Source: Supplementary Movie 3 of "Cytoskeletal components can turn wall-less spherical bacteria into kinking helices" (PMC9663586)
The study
The authors put genes for cytoskeletal proteins of Spiroplasma citri (five MreB isoforms, which are actin-like, and the protein fibril) into Mycoplasma capricolum subsp. capricolum (Mcap). Mcap has no cell wall and no mreB or fibril genes of its own. They then compare cell shape and movement between gene combinations.

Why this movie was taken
It shows live cells of strains carrying only part of the gene set, one strain after another, with title cards between. Sequence 1 is Mcap with mreB1-5 and no fibril; sequence 2 is Mcap with mreB5 only. A further sequence with fibril only is likely, but the available caption is cut off. Darkfield microscopy, unlabelled cells: bright means scattered light, not a marker. Cells are in liquid SP4 medium in a layer about 15 µm thick, not stuck down, so they also drift and jiggle by Brownian motion. A white arrow marks a cell of interest in sequence 1. Videos were recorded at 10 to 30 frames per second; playback speed and scale are not known here, and many frames are repeats.

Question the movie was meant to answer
What shape do the cells of each strain have, and does that shape or their position change over time?

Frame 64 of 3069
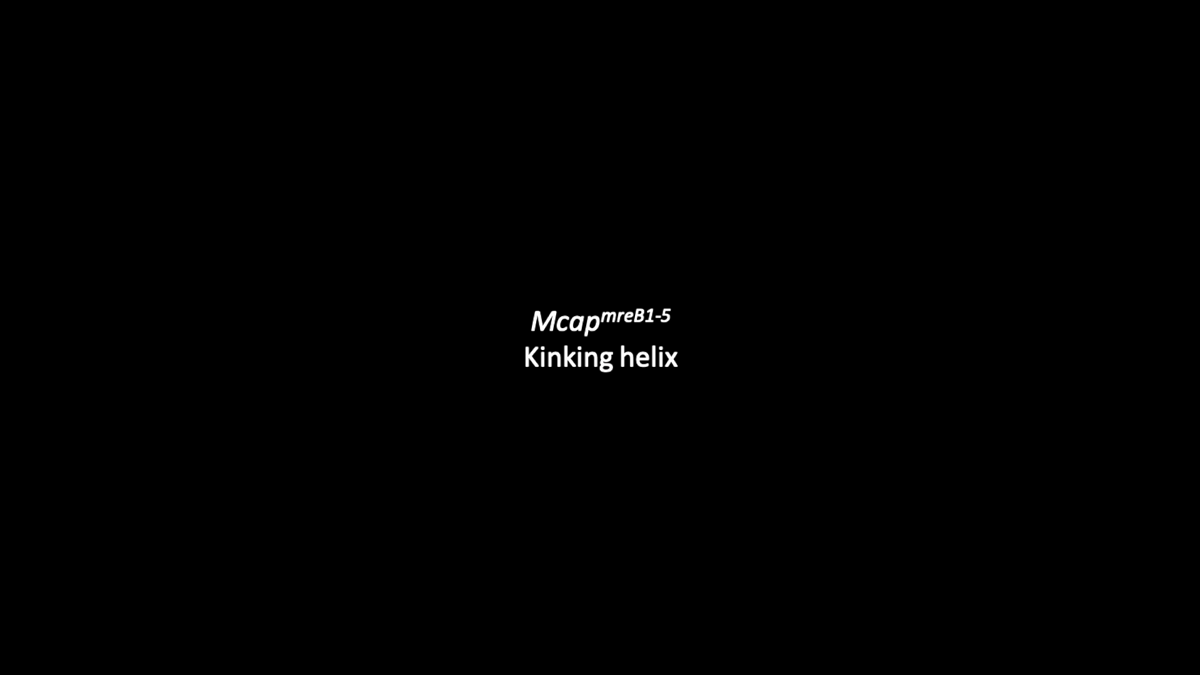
Mycoplasma capricolum is a wall-less bacterium bounded by a single membrane, so its shape depends on turgor, membrane mechanics and whatever scaffold lies beneath the membrane. Without mreB or fibril genes of its own, it normally grows as irregular, roughly rounded cells and does not swim. Spiroplasma citri, also wall-less, is a helix. Earlier work places a ribbon of fibril and MreB filaments along the inner face of its membrane, following the shortest helical path. Spiroplasma swims when a switch in helix handedness starts at one end and travels down the body as a kink, pushing against the fluid. MreBs bind and hydrolyse ATP, so changes in their filaments could supply the force, with fibril perhaps acting as an elastic backbone, though that division of labour is unsettled.

This first strain carries all five MreBs and no fibril, and so tests whether MreBs alone can bend a mycoplasma into a helix and change that shape. Active kinking should alter handedness or bend the body in an ordered way, whereas Brownian motion would mostly jostle and turn the whole cell. No cells are visible yet: the card names the strain and "Kinking helix", which is the authors' reading, still to be checked against the cells.

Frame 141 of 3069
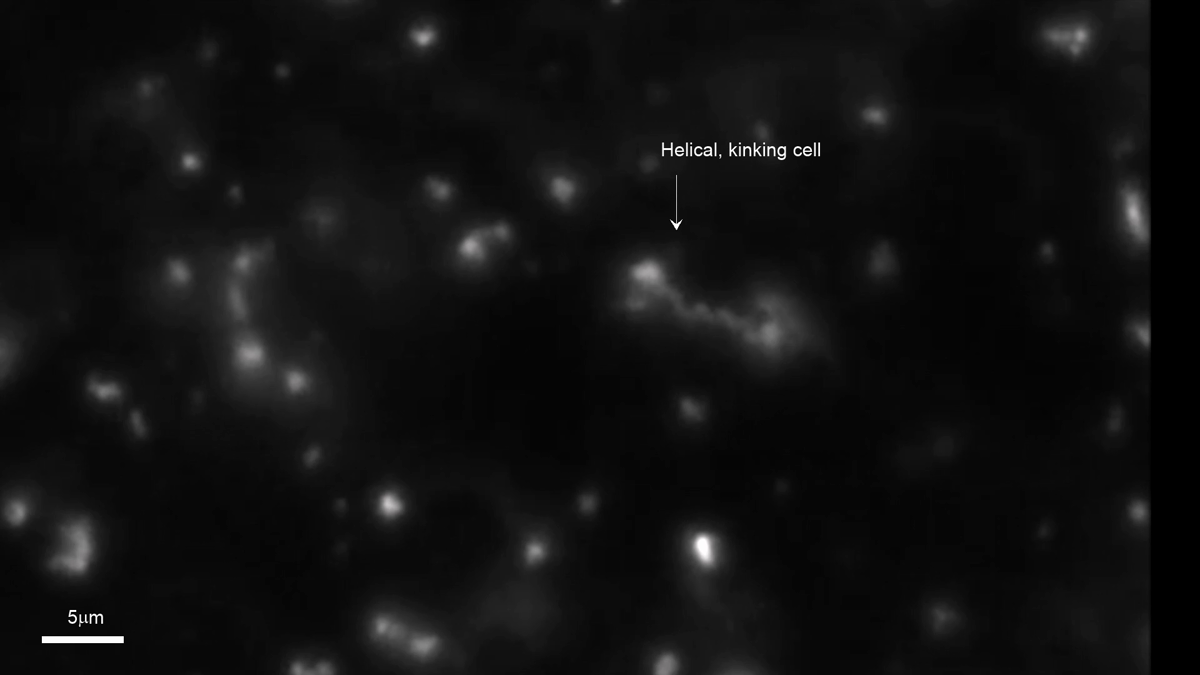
MreBs without fibril can evidently wind a mycoplasma into a helix: the arrowed cell is a filament roughly 9 µm long with regular turns about 1.3-1.4 µm apart, a form that membrane and turgor alone would not be expected to hold. Probably MreB filaments under the membrane impose this curvature. In another species, Spiroplasma eriocheiris, swimming cells have turns about 0.7 µm apart (PMC9582952), so this helix is looser. It is also flexible. It starts with a shallow step partway along, straightens, bends sharply about 4 µm from its thick end, opens, curves at its thin end and straightens again, with coils still visible along much of it. By now its thin end merges with a blurred body that already lay beside the cell in the first view, so this is probably a second, out-of-focus cell.

The localized bend and recovery fit kinking, but handedness cannot be read here, so thermal bending of a soft helix remains possible. The bright, thicker end hardly moves, so these changes yield no clear swimming. Most neighbours are compact or short and irregular, and the short one nearby mainly reorients, as Brownian motion would produce; helicity is therefore not uniform across this strain.

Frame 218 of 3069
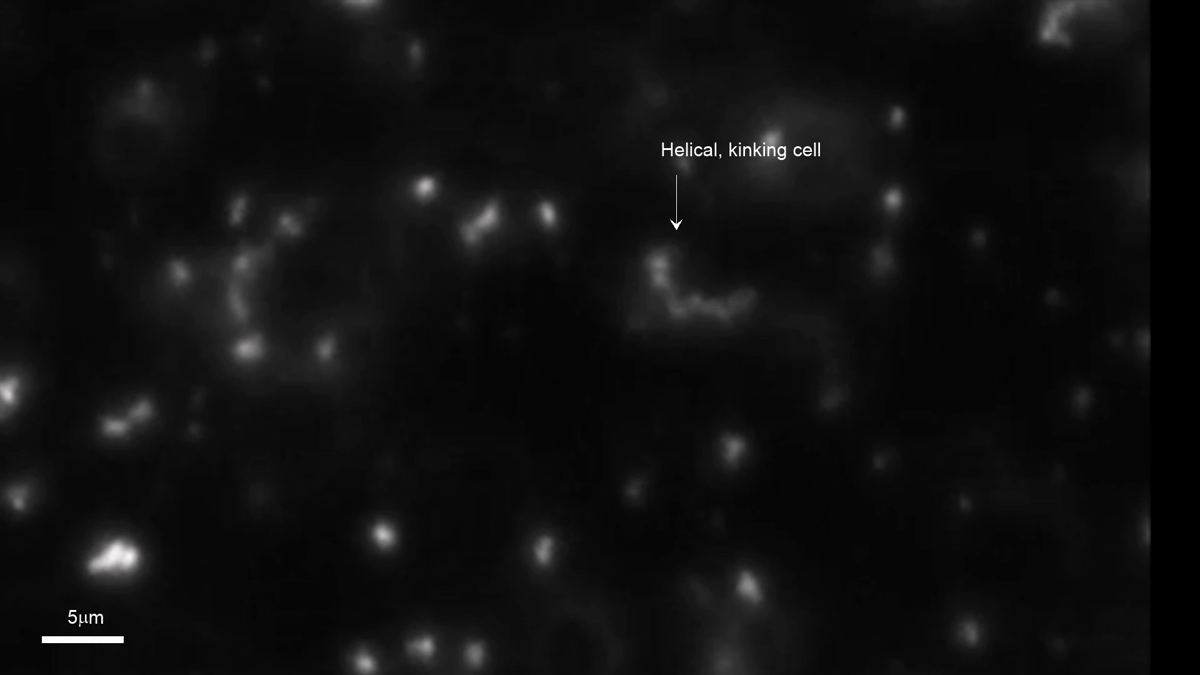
The helix keeps its coils while bending at different places along its length, so the MreB-built scaffold can flex without the cell losing its shape. The arrowed cell opens until its body is nearly straight; a step then appears partway along, and finally the body bends almost at a right angle close to the thick end. Turns remain visible on the in-focus stretches. The blurred mass beyond the thin end shifts and stretches into a loose curve. When the cell bends away from it only a dim bridge or gap lies between them, so it is probably a separate filament out of focus, and the in-focus helix stays about 9 µm long. A defocused continuation of the same cell is not excluded.

Bends that come and go at new sites fit kinking, perhaps from MreB filaments changing conformation or sliding. A soft helix buffeted thermally could look similar, and neither a handedness switch nor a steadily travelling kink is resolved. The thick end shifts less than about 1 µm, so the bending produces no clear swimming. A curved chain-like neighbour scarcely changes, perhaps stiffer or stuck, while a shorter bright one turns and alters outline, which tumbling could explain.

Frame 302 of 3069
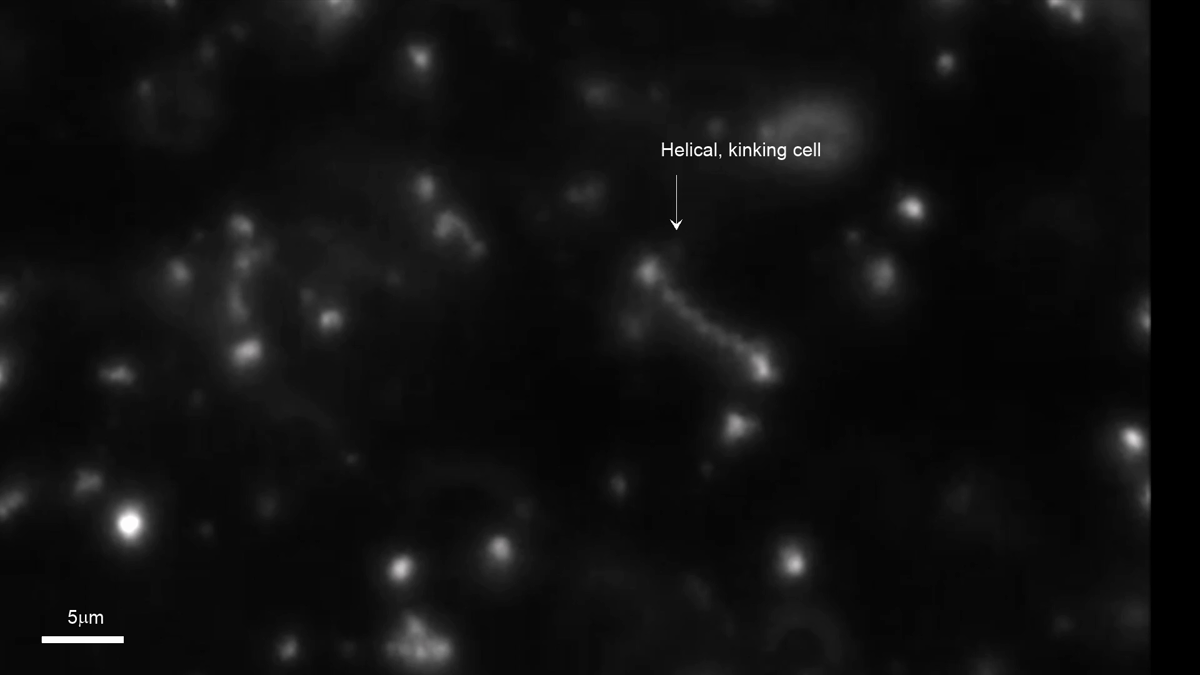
The MreB-built helix recovers its form after repeated deformation. The arrowed cell's sharp bend near the thick end opens into a shallow V, and the body then straightens. A stepped zigzag follows, made of two opposed bends about 4 and 6 µm from the thick end, before the cell straightens again and settles into a gentle arc, its fine turns clear over about 9 µm. The scaffold therefore probably stores elastic curvature without fibril. The paired, opposed bends fit a short domain of altered helicity between two junctions better than one smooth thermal bend, though thermal buckling is possible and handedness and kink travel remain unresolved.

The thick end again stays within about 1 µm while small neighbours drift past, so it may be lightly attached, which could mask weak propulsion. The blurred loop beyond the thin end fades and leaves a small sharp body just beyond the tip, with a gap between them in most views, so the loop was probably another cell.

Nearby, a two-lobed body resolves into two spots that move apart, probably drifting cells rather than division, and a bright elongated cell becomes round, as tumbling end-on would produce.

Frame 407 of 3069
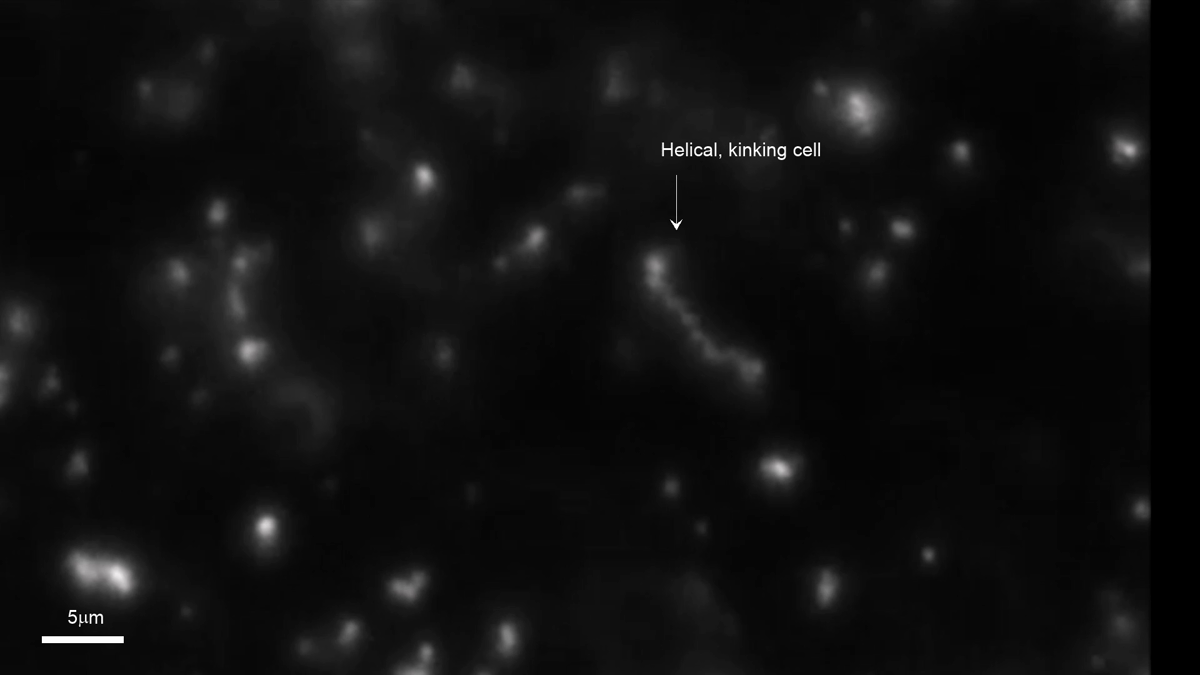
The MreB-built helix now carries one bend inward along its body, the first sign of kink travel here. The arrowed cell first straightens from its gentle arc and folds near its thin tip. In successive views that bend, always in the same sense, lies about 7.5, 6, 5.5 and 4 µm from the thick end, before the body straightens. While it is partway along, an opposed bend nearer the thick end makes a compact zigzag and cuts the end-to-end distance from about 9 to 7 µm. The cell then bends close to its thick end, steps sideways twice through paired, opposed bends near mid-body, and finishes at about 9 µm with fine turns visible and the far tip turned outward.

A moving boundary between stretches of opposite handedness, probably set by rearranging MreB filaments, would make such a bend travel. The handedness is unreadable, though, and a fold relaxing toward a held end, or unrelated thermal bends in turn, could look similar. The thick end stays within about 1 µm, so shape change still yields no net travel.

The chain-like neighbour also holds its place, while a blurred arc beyond its lower end shifts and curls. This may be a flexible extension of that cell or a separate filament. Small cells and the lobed cluster drift and tumble.

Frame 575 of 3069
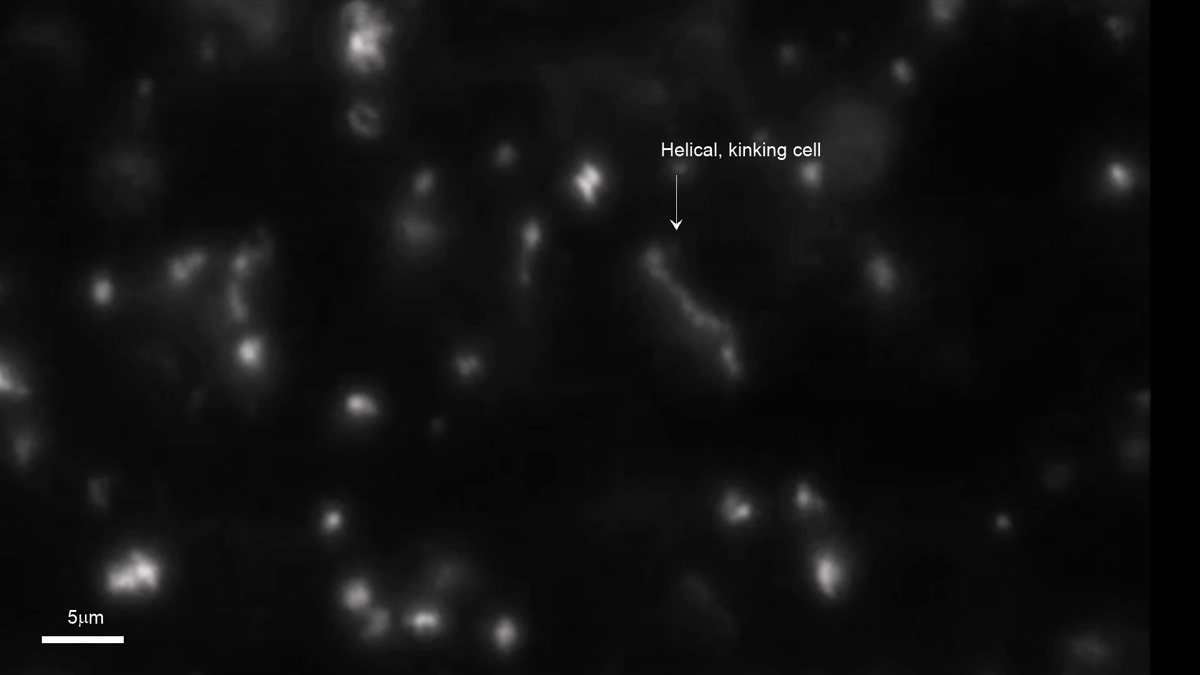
The MreB-built helix can also shift a bend outward, away from its thick end. The arrowed cell first straightens and then repeatedly steps into zigzags in its far half, with straighter moments between. A bend about 2 µm from the thick end comes and goes. Later a nearly right-angled bend about 4 µm along opens into an arc whose sharpest point moves out to 6-7 µm. The cell finishes almost straight, with a bend near its far tip. That last bend turns the opposite way, so it may be a new one, unless the helix rolled about its axis.

The earlier inward run and this outward one show that bends have no fixed direction, unlike the kinks of a swimming Spiroplasma, which run from the front to the tail. Local switching of MreB filament curvature could produce either sequence, but the handedness is still unresolved and thermal flexing remains possible, especially as this bend broadens while it moves. The thick end stays within about 1 µm, so there is still no net travel.

The blurred arc below the chain-like neighbour fades from view while that cell keeps its form, so it was probably a separate drifting object rather than an extension of the cell.

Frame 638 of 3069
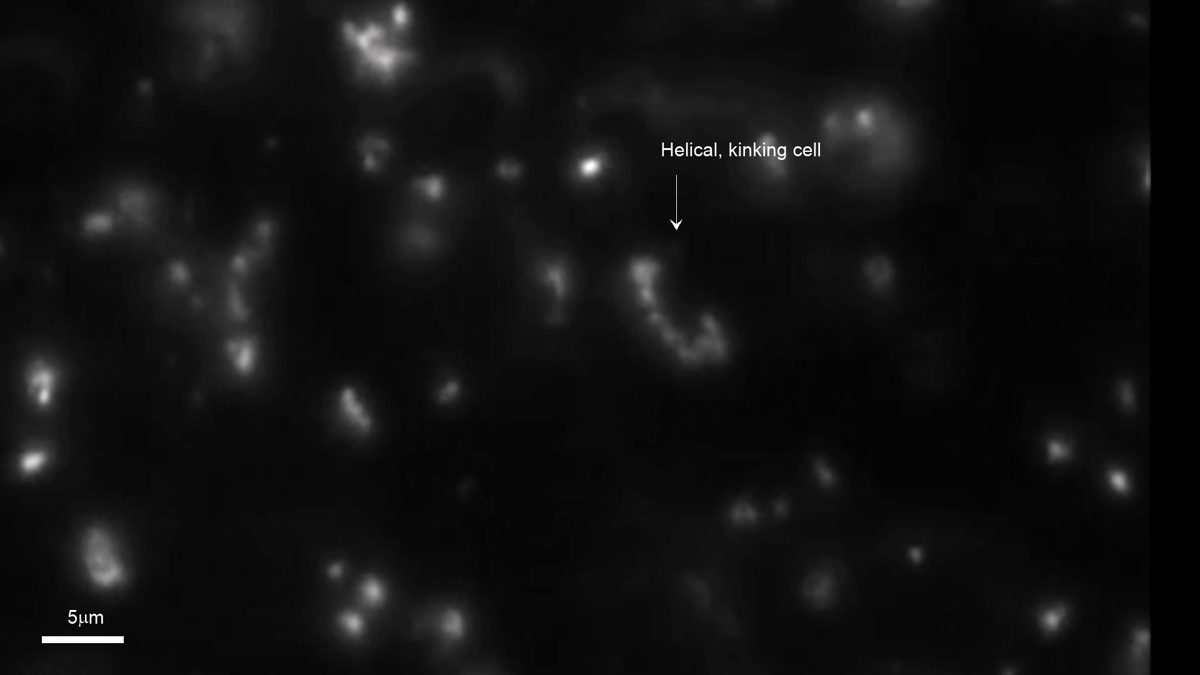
The MreB-built helix can bend tightly at either end and in opposite directions, with its turns surviving each change. The arrowed cell first becomes slightly wavy and bends sharply about 2-3 µm from the thick end. It then hooks its far third back on one side, and in successive views that bend lies about 6.5, 4.5 and 4 µm from the thick end. The body folds toward the other side around mid-body and hooks again. That cuts its end-to-end distance from about 9 to 5 µm, while its path remains roughly 9 µm with beadlike turns, so the cell has folded rather than shortened.

Local changes in MreB filament curvature or handedness could make such tight bends. The shift from 6.5 to 4 µm repeats the inward run seen earlier, but the abrupt reversal of side that follows fits a new bend, or the cell rolling about its axis, and thermal flexing remains possible. The thick end shifts only about 1 µm, so there is no clear swimming.

A bright lobed neighbour turns nearly upright, then appears shorter, which tumbling explains without active shape change.

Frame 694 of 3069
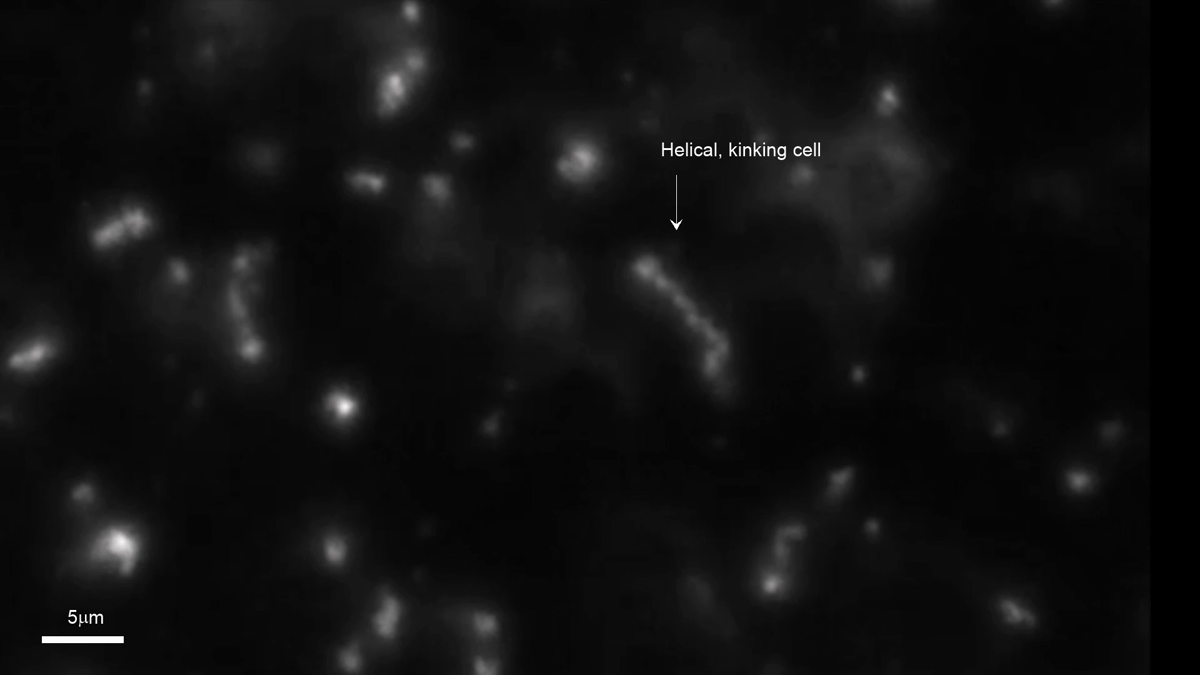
The MreB-built helix unfolds completely from its tight hook, so fibril is not needed for this elastic recovery. The arrowed cell's bend first lies in the far third, then near mid-body, then about 3-4 µm from the thick end as the far half swings open. It next straightens except for a bend of opposite sense beside the thick end, which sharpens and disappears. The far tip then turns one way and finally the other, leaving the cell about 9 µm long again with fine turns visible.

The first three positions make another run of a bend toward the thick end. However, a passive fold relaxing against a held end could look the same, and neither handedness nor continuous movement is resolved. The thick end stays within about 1 µm, so there is still no net travel.

A large lobed neighbour stretches to nearly 5 µm and compacts again, which may be flexing or tumbling. A shorter cell alternates between elongated and round, as end-on tumbling would produce.

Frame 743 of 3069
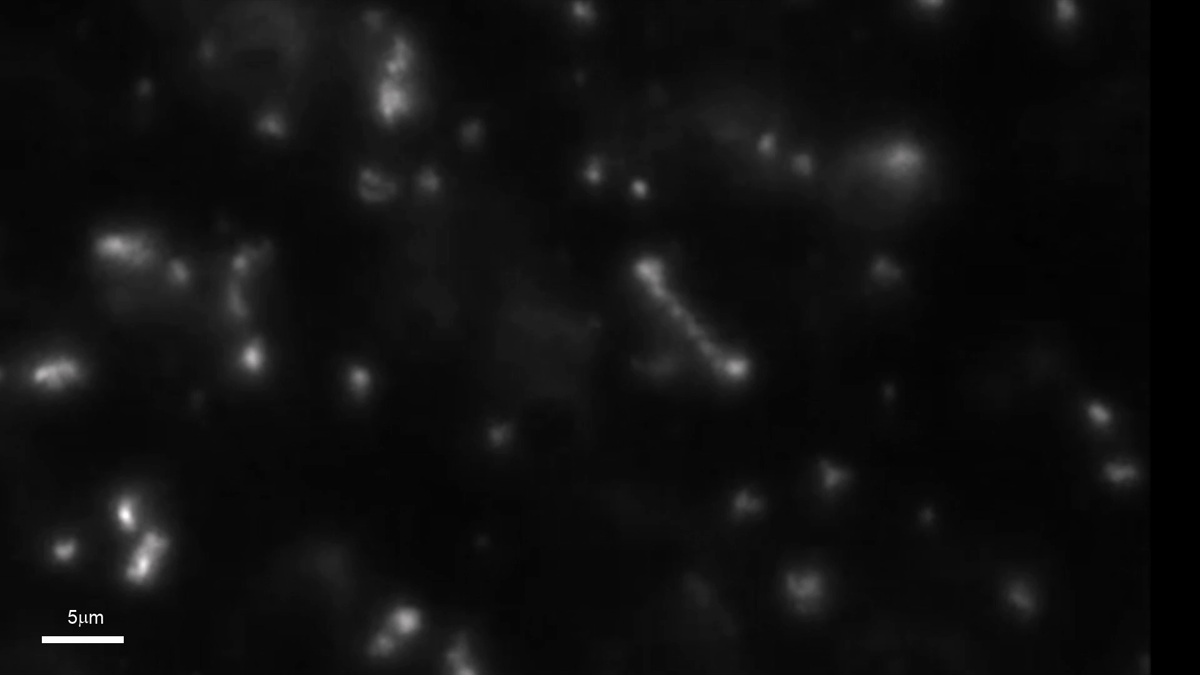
The MreB-built helix passes through another fold and recovery, now with bends of both senses in one cell. The arrowed cell starts nearly straight and bends sharply about 3 µm from the thick end. It then steps around mid-body and crumples into a compact zigzag, before its far third swings out to make a near right-angle bend about 6 µm along. That bend opens into a shallow arc, and the body ends straight at about 8 µm with fine turns still visible.

The early bend and the later one turn opposite ways, with the zigzag between them, so this is not one kink moving steadily outward. Opposed bends in the zigzag cannot come from rolling alone. They fit neighbouring domains of differing helicity, probably set by MreB filaments, though thermal buckling of a soft helix remains possible. The thick end again stays within about 1 µm, so there is no net travel.

Near the scale bar, a small cell meets the large lobed body, overlaps it, and two separate bodies then reappear; this looks like an encounter rather than division.

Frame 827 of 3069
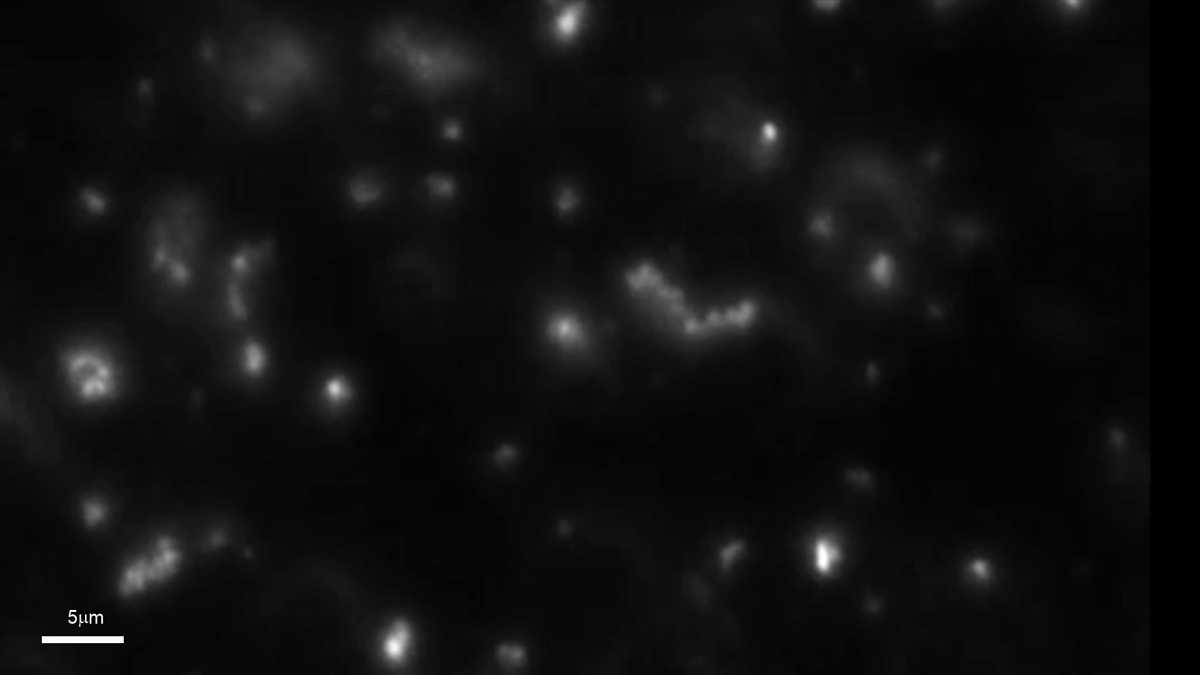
The MreB-built helix reverses the sense of its mid-body bend and keeps its turns through the change. The arrowed cell goes from nearly straight to slightly stepped, bows into an arc about 4-5 µm from the thick end, then folds the opposite way into an open V near the same place. Its turns stand out as coarse serrations along both arms, and its path stays about 8-9 µm. Local rearrangement of MreB filaments could flip the bend, but so could the cell rolling about its axis or thermal flexing. The bend does not travel visibly, and the thick end again stays within about 1 µm.

A serrated neighbour extends from about 3 to 5 µm, curves and shortens, so the arrowed cell is probably not the only helical one. Tilting or overlap with the small cell beside it could explain the length change. Another looks like a bar, an arc, then a ring, probably a curled cell tumbling from edge-on to face-on, although active curling is possible.

